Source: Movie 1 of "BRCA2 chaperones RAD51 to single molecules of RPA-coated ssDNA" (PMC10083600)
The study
The authors use optical traps, a microfluidic flow cell and fluorescence microscopy with purified human proteins to test how BRCA2 and RAD51 assemble on single-stranded DNA (ssDNA) coated with the ssDNA-binding protein RPA. It is a cell-free assay.

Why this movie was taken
It follows BRCA2 on one DNA molecule, apparently without RAD51. The engineered phage λ DNA has an 8,155-nt ssDNA gap, coated with RPA, between two double-stranded (dsDNA) arms of about 21 and 25 kb. It is tethered between two trapped 1 µm polystyrene beads (top and bottom), with flow from left to right. Single panel; printed labels give the channel. Cyan (488 nm): YOYO-1, which stains dsDNA, before it is removed. Magenta (561 nm): BRCA2, detected with fluorescent antibody. The molecule is dipped repeatedly into the BRCA2 channel (5 nM in the matching figure) and imaged in a separate channel between dips; the caption says it is re-stained with YOYO-1 at the end. The printed clock runs from 0.0 s to 115.4 s in the frames supplied. No scale given.

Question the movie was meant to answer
Does BRCA2 bind this DNA, where along it, and how does any bound signal behave over time?

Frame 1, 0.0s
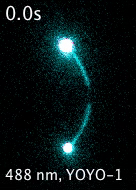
The molecule mimics an intermediate of homologous recombination: a long stretch of ssDNA, here flanked by two dsDNA arms. In cells, RPA rapidly coats such ssDNA, protecting it and removing secondary structure, but it also impedes RAD51, the recombinase that must form a filament there to search for a homologous sequence. From other work, BRCA2 helps RAD51 displace RPA: its BRC repeats bind RAD51 and its OB-fold region binds ssDNA. With RAD51 apparently absent, this experiment asks what BRCA2 does by itself: whether it reaches RPA-coated ssDNA, whether it prefers the gap, the ss/dsDNA junctions or the duplex arms, and whether it then stays, moves or leaves.

At the start, the DNA is a single intact tether. YOYO-1 marks the two duplex arms, while the interval between them is unstained, as expected for the RPA-coated gap; RPA itself is not labelled. The arms bow downstream together and their inner ends face each other across the gap, so the unseen ssDNA must still link them; a broken molecule would leave two separately streaming ends. This frame maps the arms and junctions before BRCA2 is scored. No BRCA2 signal is evident along the DNA, but this is the YOYO-1 view, so it does not test binding.

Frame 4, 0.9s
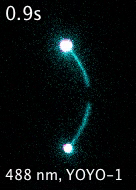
The DNA does not change visibly over this 0.9 s: both YOYO-1-stained arms hold the same bow in the flow, and their inner ends stay the same distance apart. This stability supports a continuous ssDNA link bearing the drag, and shows no progressive breakage or collapse of the gap. The upper arm is about 0.86 times as long as the lower one, so it is probably the 21 kb arm. The gap spans about 0.4 of an arm's length, slightly more than its share of the sequence (8 kb of ssDNA beside 21–25 kb of duplex), so each nucleotide of ssDNA extends at least as far as a base pair of stained duplex. The ssDNA is therefore pulled out rather than balled up. RPA probably contributes by melting hairpins, but tension from the flow would also pull them open, and this view cannot separate the two.

The haze around the beads dims while the arms remain clearly stained, probably because dye on or near the beads bleaches; it says nothing about protein binding. BRCA2 remains untested here, and the steady junction positions serve as the reference for locating it later.

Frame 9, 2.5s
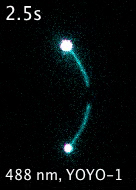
The DNA remains a continuous, steady tether, with no directional change over these 1.6 s. Both YOYO-1-stained arms keep their bow and their inner ends stay at the same separation, so the ss/dsDNA junctions hold: the duplex shows no visible fraying that would widen the gap. Small ripples along the arms come and go between frames, as expected from thermal motion under flow.

The tether's survival under 488 nm light matters because, in other work, excited YOYO-1 can nick and break DNA, and the ssDNA here has no second strand to hold it together. YOYO-1 also lengthens and unwinds duplex and could interfere with protein binding, which is probably why it is removed before BRCA2 is added. The arms could therefore shorten somewhat after destaining, so the junction positions mapped here are only approximate guides for placing BRCA2, whose binding is still untested.

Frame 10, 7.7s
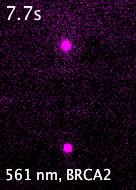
BRCA2 is now being looked for directly, and none is detectably bound to the DNA: no spot above the noise lies along the path the arms traced earlier, at either junction or in the gap. The frame does not show whether the molecule has been dipped yet. If it has not, this is the baseline for scoring later binding. If it has, no labelled BRCA2 was captured, which would be unsurprising for a brief exposure to nanomolar protein, especially if few sites are accessible on RPA-coated ssDNA. Unlabelled BRCA2 would also be missed.

The bright beads are not evidence of DNA binding, since polystyrene can fluoresce or adsorb protein and antibody nonspecifically. The diffuse haze, stronger around the upper bead, could be free fluorophore or simply background at this display contrast. With the arms unseen in this channel, the tether's continued integrity is assumed; a later BRCA2 spot held downstream between the beads would support it.

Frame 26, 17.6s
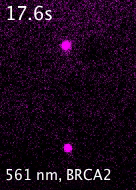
BRCA2 still has no detectable foothold on this DNA: through 17.6 s, no spot persists above the noise along the path the arms traced earlier, at either junction or across the gap. The clock skips about five seconds between two imaging bursts, and the molecule was probably dipped in BRCA2 during that interval, though the dip itself is not shown. If so, a few seconds at nanomolar concentration yielded no labelled protein that stayed bound until imaging.

That would fit slow or rare capture, perhaps because RPA covers most of the ssDNA and BRCA2, a large protein at low concentration, must find a transiently exposed stretch or a junction. It does not exclude brief contacts, since BRCA2 that bound and left before the molecule reached the imaging channel would go unseen. The slight flicker of haze around the beads shows no trend and says nothing about binding.

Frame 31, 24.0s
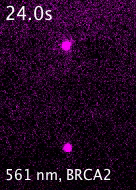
BRCA2 still shows no stable association with the DNA through 24.0 s. After another jump of about five seconds in the clock, probably a further dip, no spot persists from frame to frame along the expected path of the arms, at the junctions or in the gap.

If both jumps were dips, roughly ten seconds of combined exposure has yielded no retained, detectable BRCA2. That strengthens the case for infrequent capture, although zero events on one molecule sets only a loose upper limit on the rate, and short-lived or unlabelled BRCA2 would still be missed. The blank tether also suggests that neither the roughly 46 kb of duplex nor the RPA coat readily picks up labelled protein or antibody nonspecifically, so a later persistent spot would be easier to interpret as specific binding. The slightly stronger halo around the upper bead at 23.1 s fades within the burst and is not a DNA-binding signal.

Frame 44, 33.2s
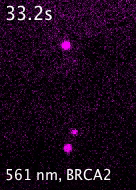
BRCA2 has now been captured on the DNA. After another jump in the clock (5.4 s, probably a dip), a compact complex is already present near the lower bead at 30.7 s and stays in place through 33.2 s. A much fainter complex recurs beside the upper bead. It is at one fixed place in frame after frame and was absent from the earlier bursts, so it is a second binding site rather than bead glare. Both lie downstream of the line between the beads, as expected on a bowed, intact tether.

Both sites lie well outside the central gap, within the duplex arms: the brighter complex is roughly 8 kb along the 25 kb arm from its bead. That qualifies my earlier remark that duplex does not readily pick up label. In other work, full-length BRCA2 binds dsDNA at nanomolar concentrations and slides along it, alongside a slow or static fraction (PMC7615647); a nonspecifically stuck antibody or protein aggregate remains possible. The brighter spot could be a BRCA2 oligomer or carry several antibodies, so brightness does not give a copy number. It stays within about 0.1 µm over these 2.5 s, less than the several tenths of a micrometre expected from the average diffusion rate reported there, so it behaves as a slow or static complex. The gap itself remains without detectable BRCA2.

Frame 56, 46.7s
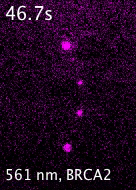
By 46.7 s BRCA2 forms two clear complexes nearer the centre of the DNA, one on each half of the tether. The complex first seen near the lower bead probably slid inward: it sits roughly 5 kb closer to the gap at 38.4 s and another 7 kb or so closer at 46.1 s, yet holds still within each imaging burst. Both shifts occurred during unrecorded intervals of about 5.2 s, probably dips. Drag on the bowed molecule would push a loosely bound protein along duplex toward the apex, perhaps more strongly during transfer between channels. In other work BRCA2–RAD51 complexes diffuse along dsDNA and often stop at ss/dsDNA junctions (PMC7615647). Loss and rebinding by a different BRCA2 remain possible, because no intermediate step was recorded.

The second clear complex appears after 40.9 s as a fresh capture, since the faint complex beside the upper bead is still there. Relative to the arms, the lower complex still lies some kilobases out on the duplex, whereas the upper one is probably at or close to its junction; without stained arms, neither can be assigned to ssDNA. The earlier stillness over 2.5 s therefore does not imply a permanently fixed site.

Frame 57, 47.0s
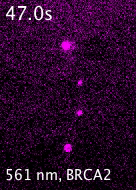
Both BRCA2 complexes stay bound over this 0.3 s, with no shift along the DNA and no change in their separation. Imaging takes place in a separate channel from the protein, so this persistence probably reflects BRCA2 staying on the DNA rather than rapid exchange with free protein. The interval is too short to measure a lifetime. Because both complexes remain downstream of the line between the beads, the tether is probably still intact and bearing the flow drag.

The lack of drift is consistent with the inward shift having happened between imaging bursts, but cannot show whether BRCA2 is now held at a junction or is simply moving too slowly to see. The faint speck on the upper half of the tether at 46.7 s lies where weak BRCA2 signal has recurred since 30.7 s. Its fading at 47.0 s, as the background brightens, is therefore flicker of a small bound complex near the detection limit, not binding and release.

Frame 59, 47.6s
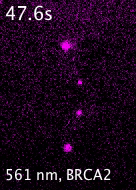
Both BRCA2 complexes remain bound through 47.6 s, each at the same place on its half of the tether and with their separation unchanged. They have been held since the burst began at 46.1 s with no detectable sliding, which fits slow dissociation in protein-free flow but is still far too short to give a lifetime.

The diffuse background, which had risen over the preceding frames, drops across the whole field in the last frame while both complexes persist, as expected if they are DNA-bound protein and the haze is a separate signal, perhaps free fluorophore or stray light. The upper complex looks slightly smaller at the same moment, but this is within frame-to-frame flicker and does not show that BRCA2 subunits or antibodies have left or bleached. The weak complex on the upper duplex arm stays too dim to follow frame by frame, but over the burst its signal recurs at the same site, so it is still bound.

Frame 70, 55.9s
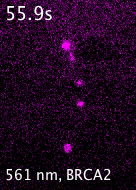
BRCA2 continues to build up on the DNA while one complex moves further toward the centre. After another unrecorded interval of about 5.2 s, probably a dip, the complex on the lower half sits closer to the gap, for a third inward shift; it then holds still from 53.8 to 55.9 s. The beads and upper complex have not moved, so this is not a general change in the tether's shape. The two central complexes are now separated by about the length expected for the extended ssDNA gap, so each is probably at or just beside a ss/dsDNA junction. Repeated displacement in one direction favours BRCA2 sliding along duplex until it reaches the junction, over random loss and rebinding, although unstained arms leave this unproven.

An elongated signal now persists along the DNA path just below the upper bead, well outside the gap. It includes the site of the faint complex seen there since 30.7 s plus new signal closer to the bead, so fresh BRCA2 has probably bound beside it on the upper duplex arm. A very weak signal also recurs on the lower arm, at the site the lower complex held at 38–41 s. It may be a small new capture or BRCA2 left behind there; reuse of one site is a reason to keep rebinding in mind.

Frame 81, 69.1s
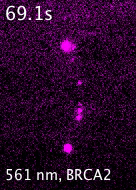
BRCA2 association changes mainly between imaging bursts. From 61.4 to 63.6 s both central complexes remain bound, and the lower one keeps its 55.9 s position, consistent with being stopped at the junction through a further probable dip. The upper complex sits roughly 0.5 µm farther outward in this burst, begins to return at 63.9 s and is back by 69.1 s. Its neighbours do not move with it, so this is BRCA2 shifting along the DNA, probably between the upper junction and the adjoining duplex, rather than flexing of the whole path. Near the upper bead, only the inner part of the elongated signal persists, at the site occupied since 30.7 s. This fits two neighbouring complexes, one lost by dissociation or bleaching.

By 69.1 s, after another gap of about 5.2 s, the lower half carries a cluster: faint signal at the former site and two brighter spots toward the lower bead. The total signal there has more than doubled, so fresh BRCA2 must have been captured beside the older complex; simple splitting cannot explain it. The older complex has dimmed, and part of it may have moved outward to join the new spots. The two bright spots lie on the lower arm a few kilobases short of the junction, one of them near the site occupied at 46–48 s.

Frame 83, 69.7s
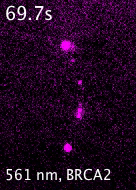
The BRCA2 cluster on the lower half of the tether is really bound: both bright complexes and the fainter one at the former site are still there at 69.7 s, about 0.6 s after first being seen. The outermost complex moves steadily toward the gap through this interval and now nearly merges with its brighter neighbour, which barely moves, as do the beads and the upper complex. This lower-arm movement during imaging shows that sliding is not confined to the dips. It covers only about 0.3 µm, but that is several times the scatter of other stationary complexes and runs in one direction, so noise is an unlikely explanation. It fits drag or diffusion carrying a newly captured, loosely held BRCA2 along duplex until it nears protein already bound. In other work, mobile BRCA2 on duplex does not pass slower BRCA2 ahead of it (PMC7615647). The near-merging does not show that the complexes touch or oligomerize, because spots this close cannot be resolved.

The upper complex stays put, and the faint complex near the upper bead dims and recovers, so no loss is scored.

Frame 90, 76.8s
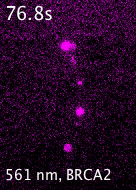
BRCA2 on the lower half of the tether has probably coalesced into one larger assembly. The weak signal at the older, more central site disappears from that site during imaging: at 71.3 s it is gone, and for that frame signal appears between the old site and the inner bright complex, as if this BRCA2 slid outward into the cluster. Two bright complexes remain just distinguishable through 71.6 s, but after another gap of about 5 s, probably a dip, a single compact, bright signal lies close to the former inner complex. The total signal does not fall across that gap, which favours the outer complex joining BRCA2 already held there. Loss of the outer complex plus fresh capture at the inner site could look similar, because the brightest parts saturate, and co-localization does not prove contact.

The outer complex comes no closer after about 70.0 s, which fits its having been stopped near its neighbour. The upper central complex stays in place but looks slightly smaller, perhaps from antibody bleaching. Near the upper bead, the weak complex seen since 30.7 s fluctuates and then appears elongated at 76.8 s, possibly new BRCA2 capture beside it, though one frame cannot establish it.

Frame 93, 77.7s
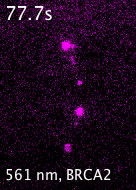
BRCA2 on the upper duplex arm is really bound: the elongated signal just inward of the upper bead recurs in about the same place through 77.7 s, which settles the doubt left by its single-frame appearance. Its length varies, but the central complexes stay compact, so whole-tether vibration is unlikely to be smearing it. More likely it is several weakly labelled BRCA2 molecules strung along the duplex, or BRCA2 diffusing locally during each exposure. These frames cannot separate the two, and no net movement toward the gap is seen.

The large assembly on the lower half stays compact and in place for this 0.9 s, as does the small upper central complex, so whatever brought BRCA2 together there is not quickly reversing. The assembly lies on the lower arm, probably a few kilobases short of the junction. A weak complex is also bound just outward of it, toward the lower bead. The same site carried a fainter signal from 53.8 s, before the cluster formed, and held the first bright complex at 38–41 s, so it is not simply BRCA2 left behind by the coalescence. Recurrent use of one stretch of duplex may reflect a local binding preference, which would favour rebinding as well as sliding.

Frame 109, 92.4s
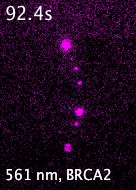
By 92.4 s BRCA2 occupies two well-separated sites on each half of the tether, and the upper central complex has visibly slid along the DNA. After a 5.2 s gap in the clock, probably a dip, it reappears at 84.4 s about 0.6 µm outward of its usual place and returns over the next second, while the neighbouring complex and both lower complexes stay still. That isolated movement fits BRCA2 sliding on the upper duplex arm and stopping again near the junction; drag could bias it inward, but it had also moved outward, so some diffusion is needed.

At the same time a new compact complex is present at 84.4 s between the upper bead and the upper central complex. It could be a fresh capture, or BRCA2 that slid inward from the elongated signal on the upper arm, which persists as a weaker, more compact spot. The weak complex outward of the lower assembly roughly doubles in signal across that gap, which suggests that more protein joined it.

All four complexes then keep their places through another 5.2 s gap (86.9 to 92.1 s). Drag therefore does not push every complex inward during each probable dip: some are held firmly even on duplex, while others move. The interval between the two central complexes, which should contain most of the ssDNA gap, still shows no distinct BRCA2, though the junctions remain unconfirmed without YOYO-1.

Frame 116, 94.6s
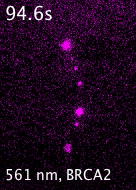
All four BRCA2 complexes stay bound and hold their places through 94.6 s, with no sliding, merging or new capture along the DNA. The two on each half also keep their spacing for these 2.2 s despite constant flow, so drag during imaging is not enough to move them visibly. Each is probably held by several protein–DNA contacts, or moves too slowly to detect over this time.

The weak BRCA2 signal nearest the upper bead also recurs at one place along the upper arm, though it is barely above noise at the end. It therefore probably remains bound as a small, localized complex; its flicker cannot distinguish bleaching from release.

The large lower assembly neither splits nor visibly loses protein, which supports a lasting cluster, while the stretch between the two central complexes still shows no distinct BRCA2.

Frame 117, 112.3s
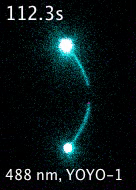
At 112.3 s re-staining shows that the tether has survived. YOYO-1 again marks two duplex arms bowed on one curve, with the ssDNA gap between their inner ends still carrying the load. The arms and gap have the same lengths as at the start, so BRCA2 has left no lasting change in the extension of the gap. A compact BRCA2 signal, seen even in this view, sits at the inner end of the lower arm. This is the movie's first direct evidence of BRCA2 at or very near an ss/dsDNA junction, though it cannot be placed on ssDNA rather than the duplex edge.

It is probably the bright lower assembly, but that assembly had apparently not yet reached the junction at 94.6 s. The bow is deeper than the one the BRCA2 complexes traced, as expected if the dye lengthens the duplex, yet the whole contour grew by only about 5%. If the arms had been shortened enough to put the assembly at the junction, the 8,155-nt gap would have had to span about 1 nm per nucleotide, beyond the roughly 0.7 nm contour length of ssDNA (PMC3919573). It more likely lay a few kilobases out on the lower arm and slid in during the unrecorded 17.7 s; fresh capture at the junction after loss of the older assembly is also possible. The upper central complex was probably close to the other junction. The other complexes are not evident here, but this is the YOYO-1 view, so it does not show that they left.

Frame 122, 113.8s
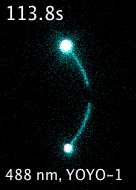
BRCA2 stays bound at the lower ss/dsDNA junction: its compact signal recurs at the gap-facing tip of the lower arm throughout these 1.5 s, following the tip through its small ripples. That makes a chance noise spot unlikely and shows a complex carried by the DNA in protein-free flow, with no visible sliding into the duplex. It sits at the very edge of the YOYO-1 stain, perhaps just beyond it. BRCA2 may therefore contact the first stretch of ssDNA, the duplex end or both, since a diffraction-limited spot spans several hundred nucleotides. Its apparent dimming by 113.8 s could be flicker or bleaching, so it is not scored as release.

The upper junction shows no comparable signal, but BRCA2 there may simply be too weak for this view. Both arms keep their bow and gap, so the RPA-coated ssDNA still bears the load.

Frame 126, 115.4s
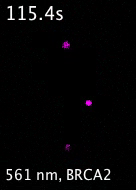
BRCA2 is still held at the lower ss/dsDNA junction at 115.4 s. Its own channel shows one compact, intense complex where the lower arm's gap-facing tip lay at 114.8 s, confirming that the weak signal in the YOYO-1 view was BRCA2 and that its dimming was not release. Both arms kept their bow and gap through 114.8 s. The complex is probably the large lower assembly, bound for tens of seconds, perhaps enlarged by the outer lower complex sliding into it during the unrecorded interval.

No other BRCA2 is detectable on either arm or at the upper junction, although three other complexes were clear at 94.6 s. The display is much darker now, so very weak complexes could be hidden. Those three, however, were about as bright at their centres as the lower bead, and that bead is still visible, so their signal has probably gone. Dissociation, bleaching, displacement by YOYO-1 or sliding into the junction complex could each explain it. On this molecule, then, BRCA2 without RAD51 can lodge durably at the ssDNA edge, while the arm complexes may be less lasting. In other work RPA likewise shifts BRCA2 and RAD51 toward the edges of an ssDNA gap (PMC7615647). Whether it contacts ssDNA, duplex or both remains unresolved.

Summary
In recombination, BRCA2 helps RAD51 replace RPA on ssDNA. Here BRCA2 apparently acts alone on one gapped molecule, recorded in short bursts separated by unrecorded intervals of about 5.2 s that were probably dips. At 0.0–2.5 s, YOYO-1 maps two duplex arms whose continuous bow implies an intact, unstained ssDNA link. No BRCA2 is detectable from 7.7 to 25.3 s. At 30.7 s a bright complex and a faint one appear on opposite duplex arms, near the beads. The lower signal then appears successively closer to the centre at 38.4, 46.1 and 53.8 s, while an upper central complex is present from 46.1 s, usually near one site. More BRCA2 accumulates: a lower cluster at 69.1 s, whose signal is more than double that of the earlier lower complex, condenses into one bright assembly by 76.8 s. At 84.4–85.3 s the upper central complex slides about 0.6 µm inward while its neighbours stay still. Four clear complexes hold position at 92.1–94.6 s. Re-staining at 112.3 s shows the tether survived with arms and gap unchanged; BRCA2 at the lower ss/dsDNA junction is the only complex detected on the DNA at 115.4 s, and it is still there in the last frame.

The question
Partly answered. Labelled BRCA2 binds without evident RAD51 (30.7 s onward). The re-stained views at 112.3–114.8 s, with the BRCA2 view at 115.4 s, place one complex at the lower junction; signals near both beads (30.7, 55.9, 77.7 s) show binding on duplex. Between stainings the junctions are not marked, but the DNA contour is only about 5% shorter than when stained, and ssDNA cannot exceed roughly 0.7 nm per nucleotide (PMC3919573), so the unstained arms are probably at most about a fifth shorter. On that basis the central complexes at 53.8–63.9 s sit at or beside the two junctions, and the lower assembly of 76.8–94.6 s lies a few kilobases out on the duplex. No distinct BRCA2 is seen well inside the gap, so binding to ssDNA away from its edges is not shown. Signals accumulate, mostly hold still within bursts, and sometimes shift within or between them; some fade. One molecule gives no reliable preference or off-rate.

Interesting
1. BRCA2 may reach the gap edge through duplex. The lower signal moves inward at 38.4, 46.1 and 53.8 s, then stops near the junction. Movement is also caught during imaging at 69.1–70.0 and 84.4–85.3 s. Other work found BRCA2–RAD51 sliding on dsDNA by diffusion and often stopping at junctions (PMC7615647). Against one continuous slide, the lower complexes hold still within most bursts, and later BRCA2 appears again at or near earlier sites, so rebinding at preferred sites is possible. Confidence is moderate for sliding in general and low for the stepwise inward path. Continuous imaging without flow, with marked junctions and duplex-only controls, would test it.

2. BRCA2 may gather into assemblies. Two lower spots at 71.6 s become one bright signal by 76.8 s without loss of total signal, which could concentrate RAD51-loading sites. Coalescence is likely, but the brightest signal saturates and oligomerization is uncertain: fresh capture or antibody crosslinking could contribute. Directly labelled, monovalent BRCA2 in two colours and photobleaching step counts would distinguish these.

3. The junction may retain BRCA2 best. Only the lower junction complex is detected at 115.4 s, after three other complexes about as bright as the lower bead were clear at 94.6 s; the bead is still visible, so a darker display alone does not explain their absence. Junction anchoring could favour RAD51 loading at gap edges. Confidence is low, because dye displacement, bleaching or merging could account for the losses. Lifetimes on many molecules, without re-staining and with varied illumination, would test it.

